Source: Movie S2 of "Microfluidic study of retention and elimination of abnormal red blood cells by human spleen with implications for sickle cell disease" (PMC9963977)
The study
The authors build an oxygen-controlled spleen-on-a-chip. One module (S-Chip) models the narrow slits between endothelial cells that red blood cells must squeeze through in the spleen; another (M-Chip) models the macrophages. They compare red cells from healthy donors (AA) and from people with homozygous sickle cell disease (SS), with and without low oxygen.

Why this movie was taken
It shows SS red cells in the S-Chip under normoxia; companion movies show AA cells under normoxia and SS cells under hypoxia. A single grayscale microscope view, with no fluorescent marker, shows a channel crossed by a curved row of 32 micro-slits, each 3 µm wide, 5 µm deep and 15 µm long. Blood diluted to 10% hematocrit in buffered saline with albumin is driven by gravity at a pressure difference of about 3 kPa. Red cells appear dark. Playback is sped up 4×; no clock or scale bar is visible in the frames seen, and the frame interval is not given.

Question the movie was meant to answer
How do SS red cells behave when they reach the slits under normoxia, and does the state of the slits change over time?

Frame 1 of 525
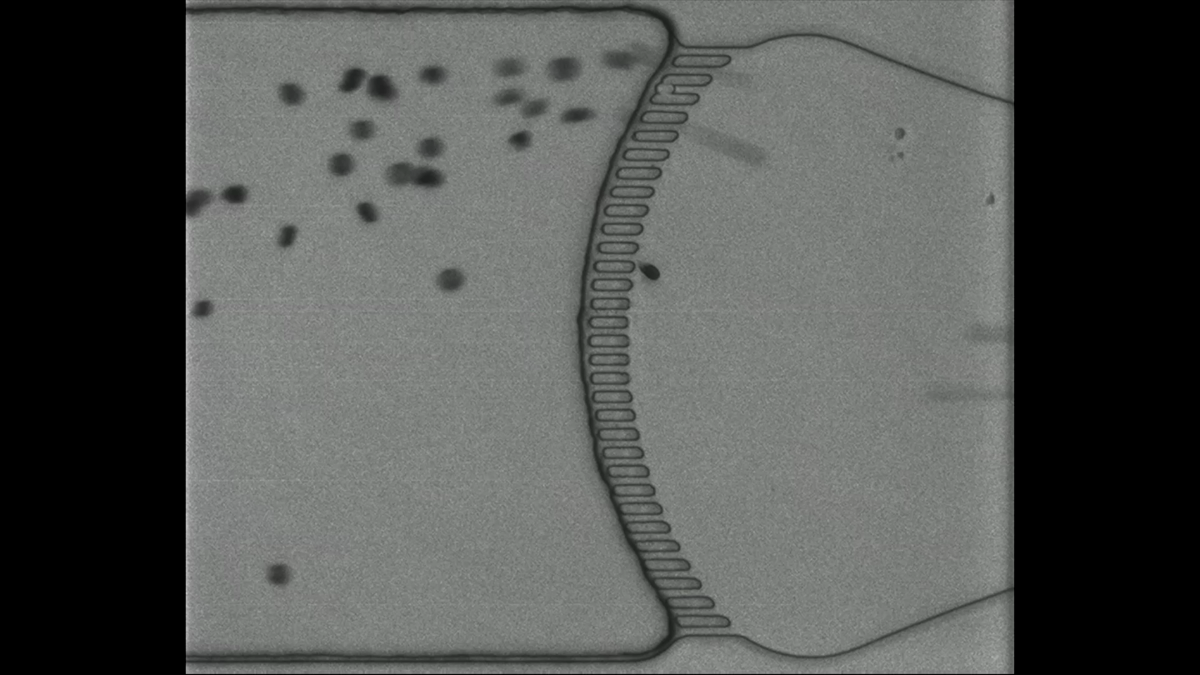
Red cells from a person with homozygous sickle cell disease are starting to reach an artificial version of the spleen's filter. In the spleen, red cells leaving the red pulp cords must squeeze between endothelial cells to re-enter the circulation. A healthy disc, roughly 8 µm across, passes because its spare membrane, fluid interior and elastic spectrin skeleton let it fold. Here the pressure difference pushes cells against rigid 3 µm slits. With oxygen present, sickle hemoglobin should stay largely unpolymerized, so the test is whether lasting damage, such as dehydration, a stiffened membrane or irreversible sickling, is enough to hold some cells back, and whether held cells alter the filter over time.

The filter is still almost entirely open: about twenty cells, mostly rounded or oval, are approaching unevenly along one side of the inlet, and no row of cells lines the slit entrances. Some cells are probably already getting through, since faint streaks beyond the slits fit cells moving fast enough to blur during the exposure. One dark, compact cell sits sharply defined at a slit exit near the middle of the row, so it is slow or stationary; it may be adhering there or just emerging, which one frame cannot settle.

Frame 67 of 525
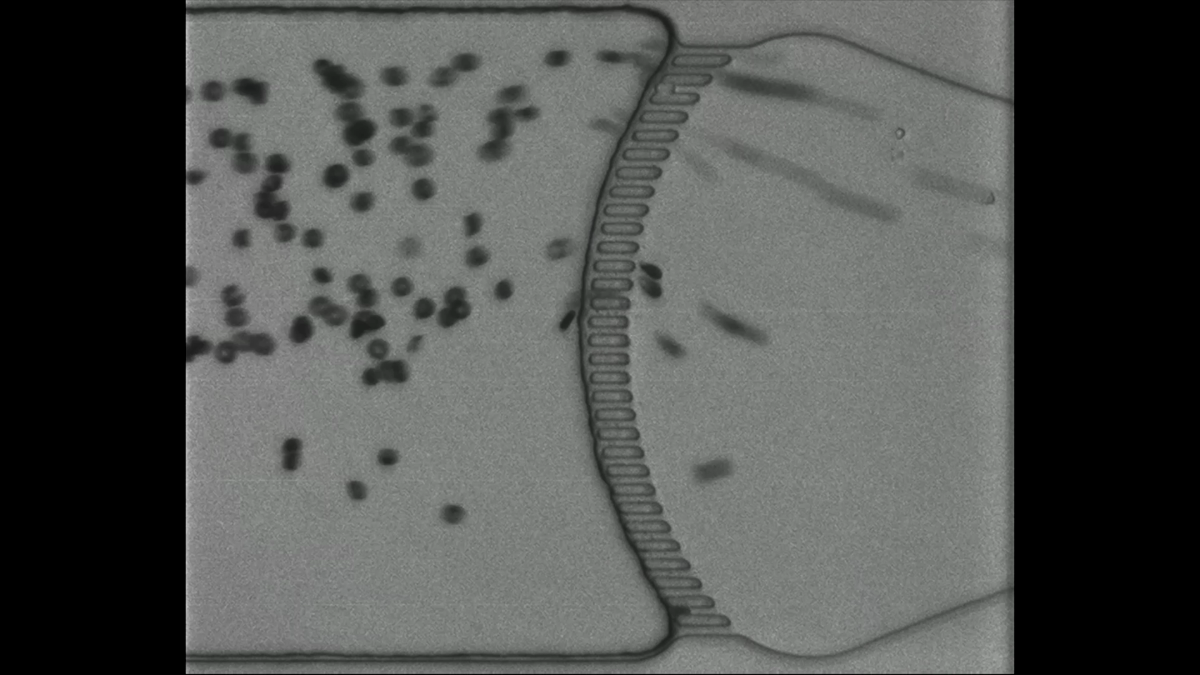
The filter is still clearing most of the sickle cells that reach it. Several times more cells now approach, yet no line of waiting cells has built up at the entrances, no slit holds a motionless cell inside it, and streaks leave many slits, now including some in the previously unused half. Most of these oxygenated cells therefore probably keep enough spare membrane and fluid interior to fold through 3 µm quickly. Several approaching cells show a pale centre, suggesting a preserved biconcave disc.

Passage is not uniform, though. The compact cell at a mid-row exit has stayed put throughout, so it was not simply emerging; it is either stuck to the wall or still snagged by its trailing end. A second cell now lies beside it, while another that lingered at an exit farther along the row has since gone, so some holds are temporary. Other cells keep passing through the slits around the held cell, so it has not shut them. A dark, narrow cell has just advanced to a mid-row entrance, a candidate for a stiff, dense sickle cell, but it is still arriving and shows no sign yet of being retained.

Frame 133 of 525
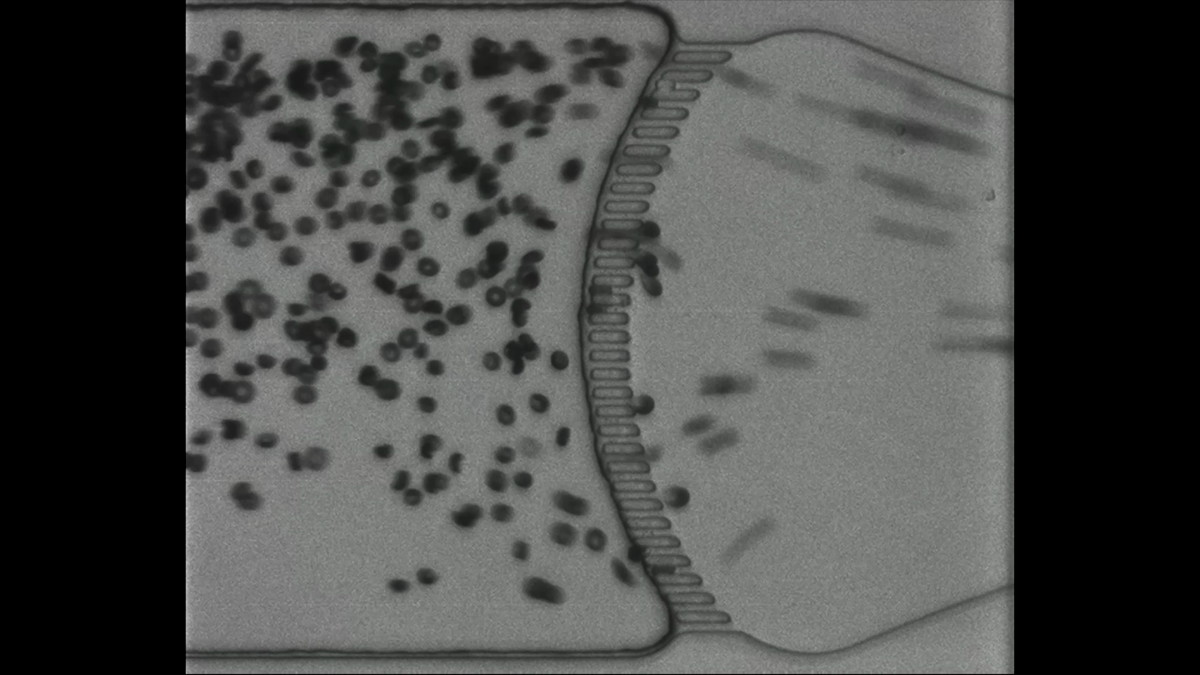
Sickle cells have begun to lodge inside individual slits, while the filter as a whole still passes them. The suspension reaching it is much denser and spreads along nearly the whole row, yet no queue lines the entrances, and streaks leave from both halves. Most oxygenated cells therefore still deform fast enough to clear, including the dark, narrow cell at the mid-row entrance, which was gone soon after the last note.

Three or four slits now hold a motionless dark cell in their entrance half: two neighbours in the middle and one or two nearer the ends. These cells have pushed partway in and stopped, as expected of a poorly deformable minority with too little spare membrane or too stiff an interior. Another slit held a cell for a short while and then released it.

The cells at the exits are a different group. Those at mid-row remain and have gained neighbours, one farther along has stayed since midway through this interval, and another has just appeared. Cells still pass through slits directly behind some of them, so they are not the plugs; they are probably stuck to the wall or hanging by their trailing ends. Flow can divert through open slits, which would explain why a few blockages have not stalled the rest.

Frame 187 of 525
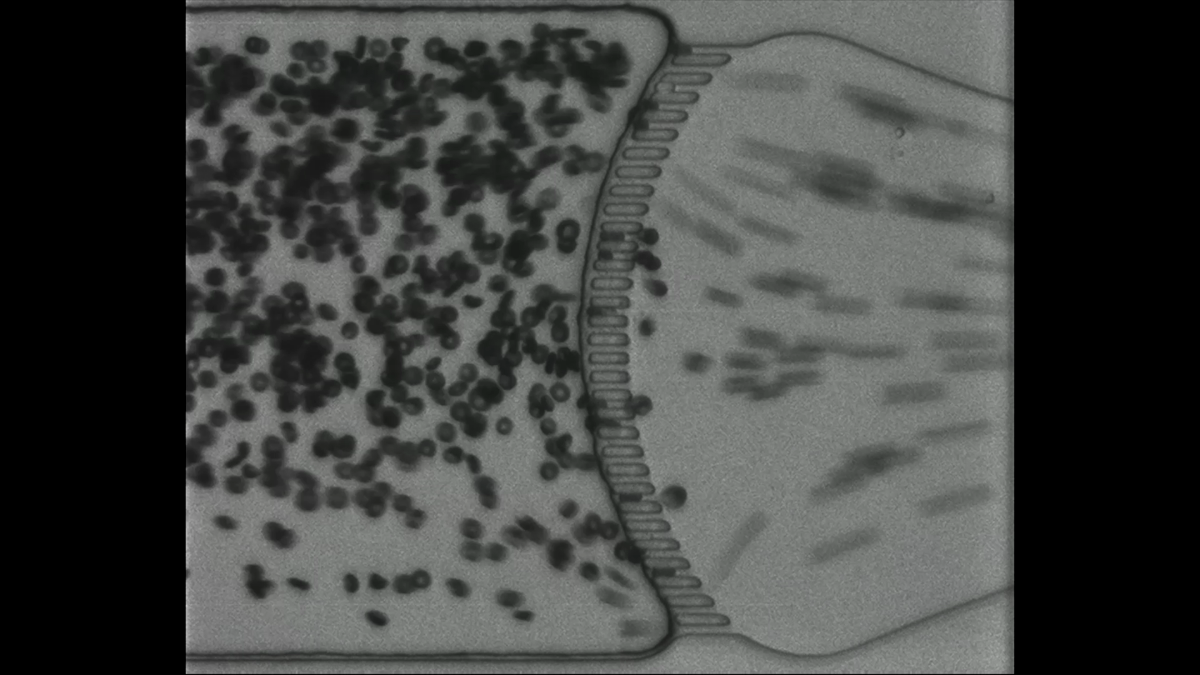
The filter is gaining lodged sickle cells without clogging: about six or seven slits now hold a motionless cell, roughly twice as many as before. Four of them filled almost together partway through the interval. The process also runs backward, since one of the first two mid-row plugs has cleared. Cells are reaching the filter faster too. The inlet is crowded along nearly its whole width and more streaks leave across both halves, so most oxygenated cells, many with pale biconcave centres, are probably still folding quickly through the open slits.

The cells at the exits have stayed through the whole interval: the mid-row group and the two isolated cells farther along. Three of the newly blocked slits lie directly behind such cells, which were there first. An exit cell may help a plug form by narrowing the outlet, or both may simply mark slits that many cells use. A compact cell has also remained at an entrance near the far end of the row. Arrest before or just inside the entrance fits a cell too stiff, or too short of spare membrane, to fold through, although adhesion could also hold it. Neighbouring open slits probably carry the diverted flow.

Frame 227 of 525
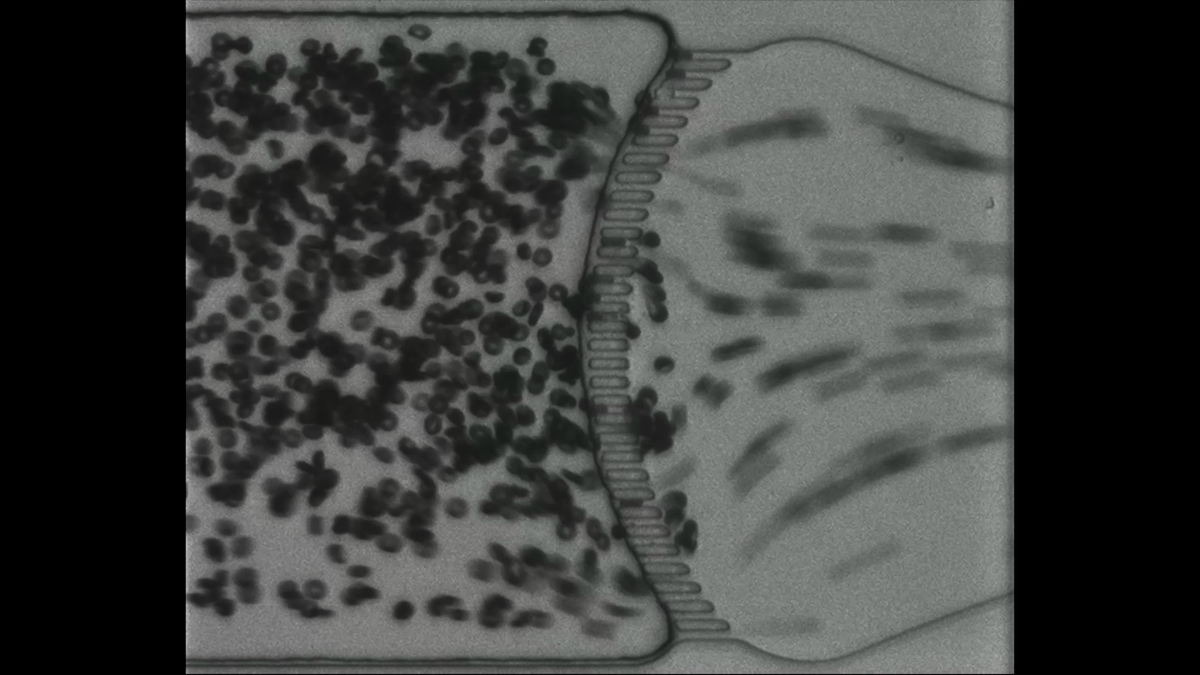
Sickle cells are now obstructing the middle of the filter, where four slits close together hold lodged cells, while the ends keep clearing. The total remains at about seven blocked slits, because plugs are being exchanged: three slits released their cells, others filled, and one mid-row slit opened and was blocked again. Lodging is therefore often temporary, as if a stiff cell is eventually pushed through or rearranged by the pressure across it.

The persistent mid-row exit group has lengthened, and the two sites farther along, each previously marked by a single cell, now carry small clusters. Blocked slits send out no jet, so they probably leave slack flow at their outlets where passing cells linger or stick; adhesion and mechanical snagging remain indistinguishable.

Cells crowd closer to the middle entrances and many stay sharply resolved there, whereas those entering toward both ends blur with speed. Several cells beyond the middle leave short streaks, while the end slits feed longer ones. This fits flow diverting around the added resistance, although the curved geometry may contribute. No full queue has formed, so most oxygenated cells probably still deform enough to pass, even as the suspension reaching the filter becomes denser.

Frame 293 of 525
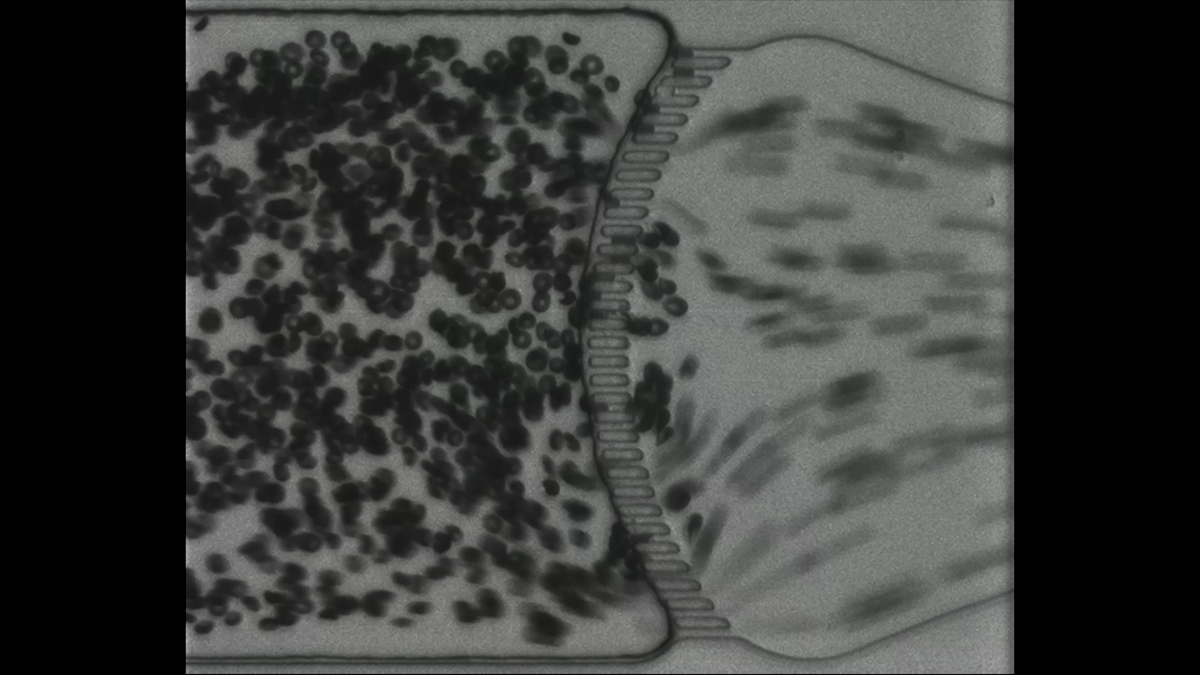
About ten slits now hold a lodged sickle cell, and the blockages reach beyond the middle toward both ends, yet the filter still clears cells across most of its width. The rise from about seven came with continued exchange. One slit toward an end, blocked since well before the last note, released its cell shortly before this frame, and others then streamed through it. The cell at that slit's exit stayed where it was, which shows that exit cells and plugs are separate: this one clings to the outlet without shutting the slit.

The mid-row exit group has gained cells and projects farther into the outlet, and the neighbouring cluster has persisted. The outermost cluster has shrunk to about two cells, so some of its members were only slowed or weakly adherent.

Supply keeps climbing, and the formerly sparse side of the inlet is now well filled. Cells near the middle entrances, several with pale biconcave centres, stay sharply resolved, while those heading for the ends blur with speed. Sound-looking discs are therefore probably waiting behind slits blocked by stiffer cells, with flow diverting sideways. A dense knot sits at entrances toward one end, with a lodged cell in a slit beside it, so it is probably partly a queue behind blocked slits. Numerous streaks beyond the row show that most oxygenated cells probably still pass.

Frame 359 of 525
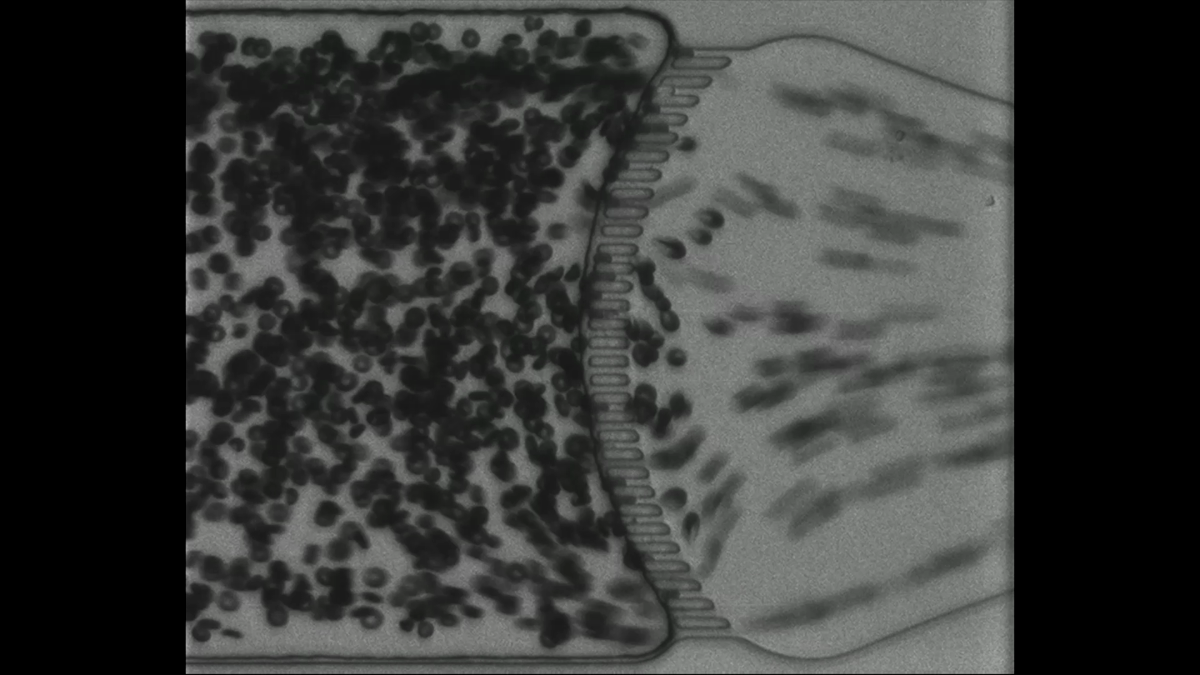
The filter is trading blocked slits rather than simply filling: it still passes cells freely, but about twelve slits now hold a lodged sickle cell, slightly more than before. Near the middle, the longest-held plug so far cleared, and a second followed soon after; several others formed, more of them toward one end. The mid-row exit group loosened and spread once the slit behind it reopened, its dense neighbouring cluster has thinned, and the outermost pair persists.

Some cells now sit two to three cell diameters beyond the middle exits, too far out to be held in a slit. They have rounded ends downstream and tapered ends pointing back toward the exits, and they kept nearly the same place over the last part of the interval while streaks passed close by. Slack flow alone would not hold them, so they are probably stuck by a point of membrane and drawn out by the flow. Red cells adhering to glass are known to form such tethers under shear (PMC8228733).

The dense knot at the entrances toward one end shifted and thinned, so much of it was crowding, but a few cells stayed against those entrances and lodged cells are visible in nearby slits. Gaps keep reopening in front of other entrances despite the dense supply, and long streaks leave both ends, so most oxygenated cells probably still fold through.

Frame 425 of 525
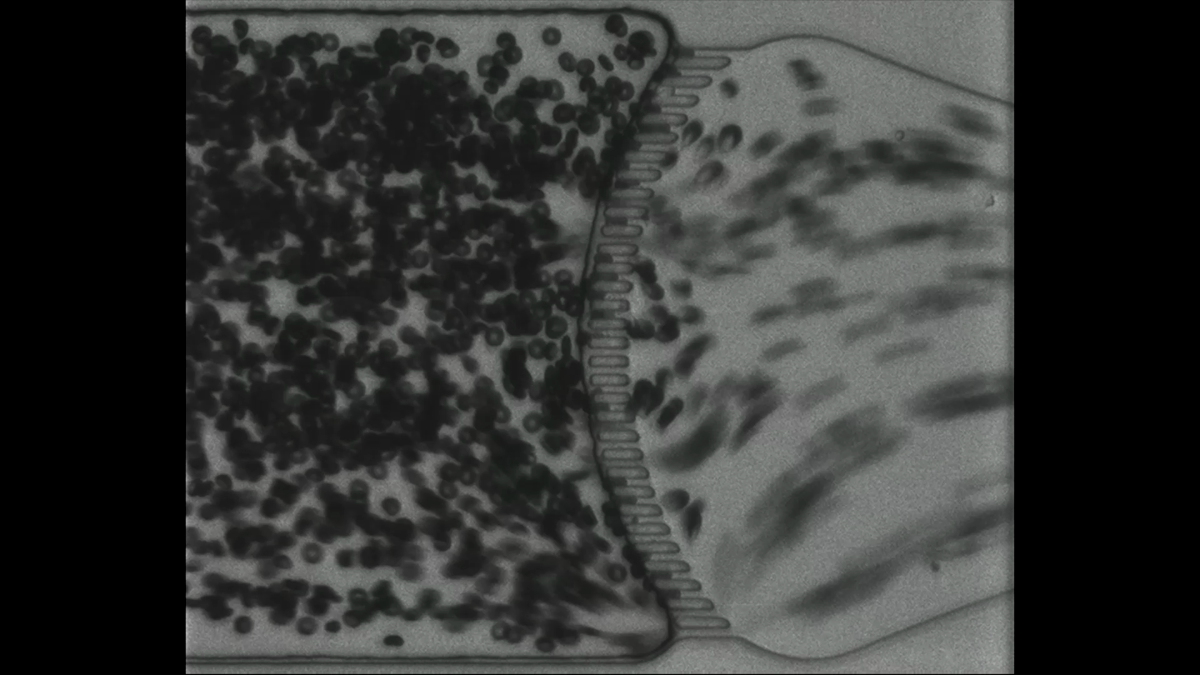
Lodged sickle cells now block most slits at one end of the filter, and flow is shifting to slits that still conduct well. Cells there used to blur into the entrances and leave long streaks. Early in this interval they slowed, and they now sit sharply resolved on both sides, many pale-centred discs on the inlet side, while the few that emerge drift. A loose clump formed in this slack outlet and then dispersed, so it was slow-moving rather than firmly stuck.

The change was abrupt, and motionless dark cells in the neighbouring slits explain it. Several slits at that end were already occupied; one more filled just as the flow slowed and another near the end of the interval. With so few left open, each new plug removes a large share of the remaining conductance. Pale-centred discs waiting behind them need not be stiff themselves.

As that end slowed, slits between it and the middle began drawing cells in a fast, blurred stream, whose outlet streaks bend toward the stalled side. The opposite end still runs fast. The mid-row holds and outermost pair persist. About half of all slits are now blocked, yet passage continues through a changing set of open ones.

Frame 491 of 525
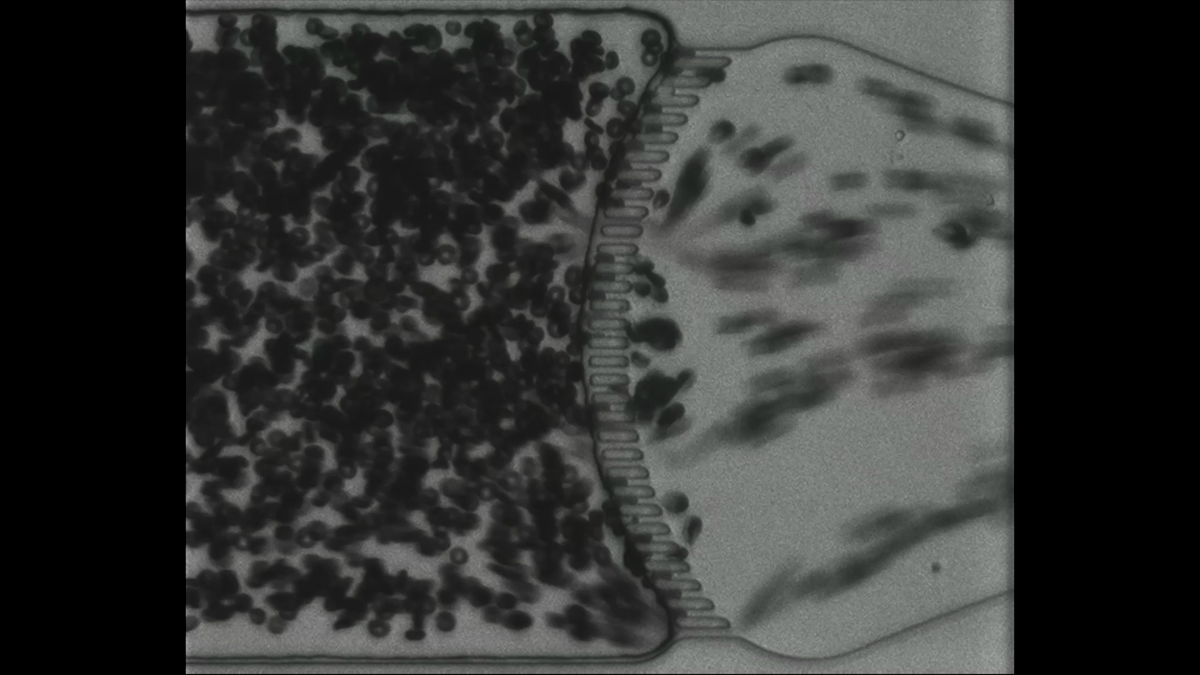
The end slits that stalled have recovered, then faltered again, so that obstruction was partly reversible. Soon after the last note, a lodged cell left a slit at that end and another left a mid-row slit within a frame or so; at once cells streamed out in long, dense streaks. Near the end of the interval cells sit sharply at those entrances again, and slits closer to the middle send streaks fanning toward the weakened end. Nearly simultaneous clearing of separate slits hints at a shared jolt in pressure, though one release could also have triggered the other. About half of all slits remain blocked.

Adhesion now has better support. Teardrop-shaped cells sit in the open outlet, rounded ends downstream. When the end recovered they swung round with the turning stream within two frames. Two then stayed almost in place while neighbours streaked past, and swung back toward the stalled end when flow turned again; a third crept downstream by roughly 45 µm. They are too far out to be pinned in a slit, so they are probably anchored upstream by drawn-out membrane.

Compact clumps have thickened at the middle exits, and the outermost pair remains. The opposite end now releases a narrower stream, because lodged cells have closed more slits there.

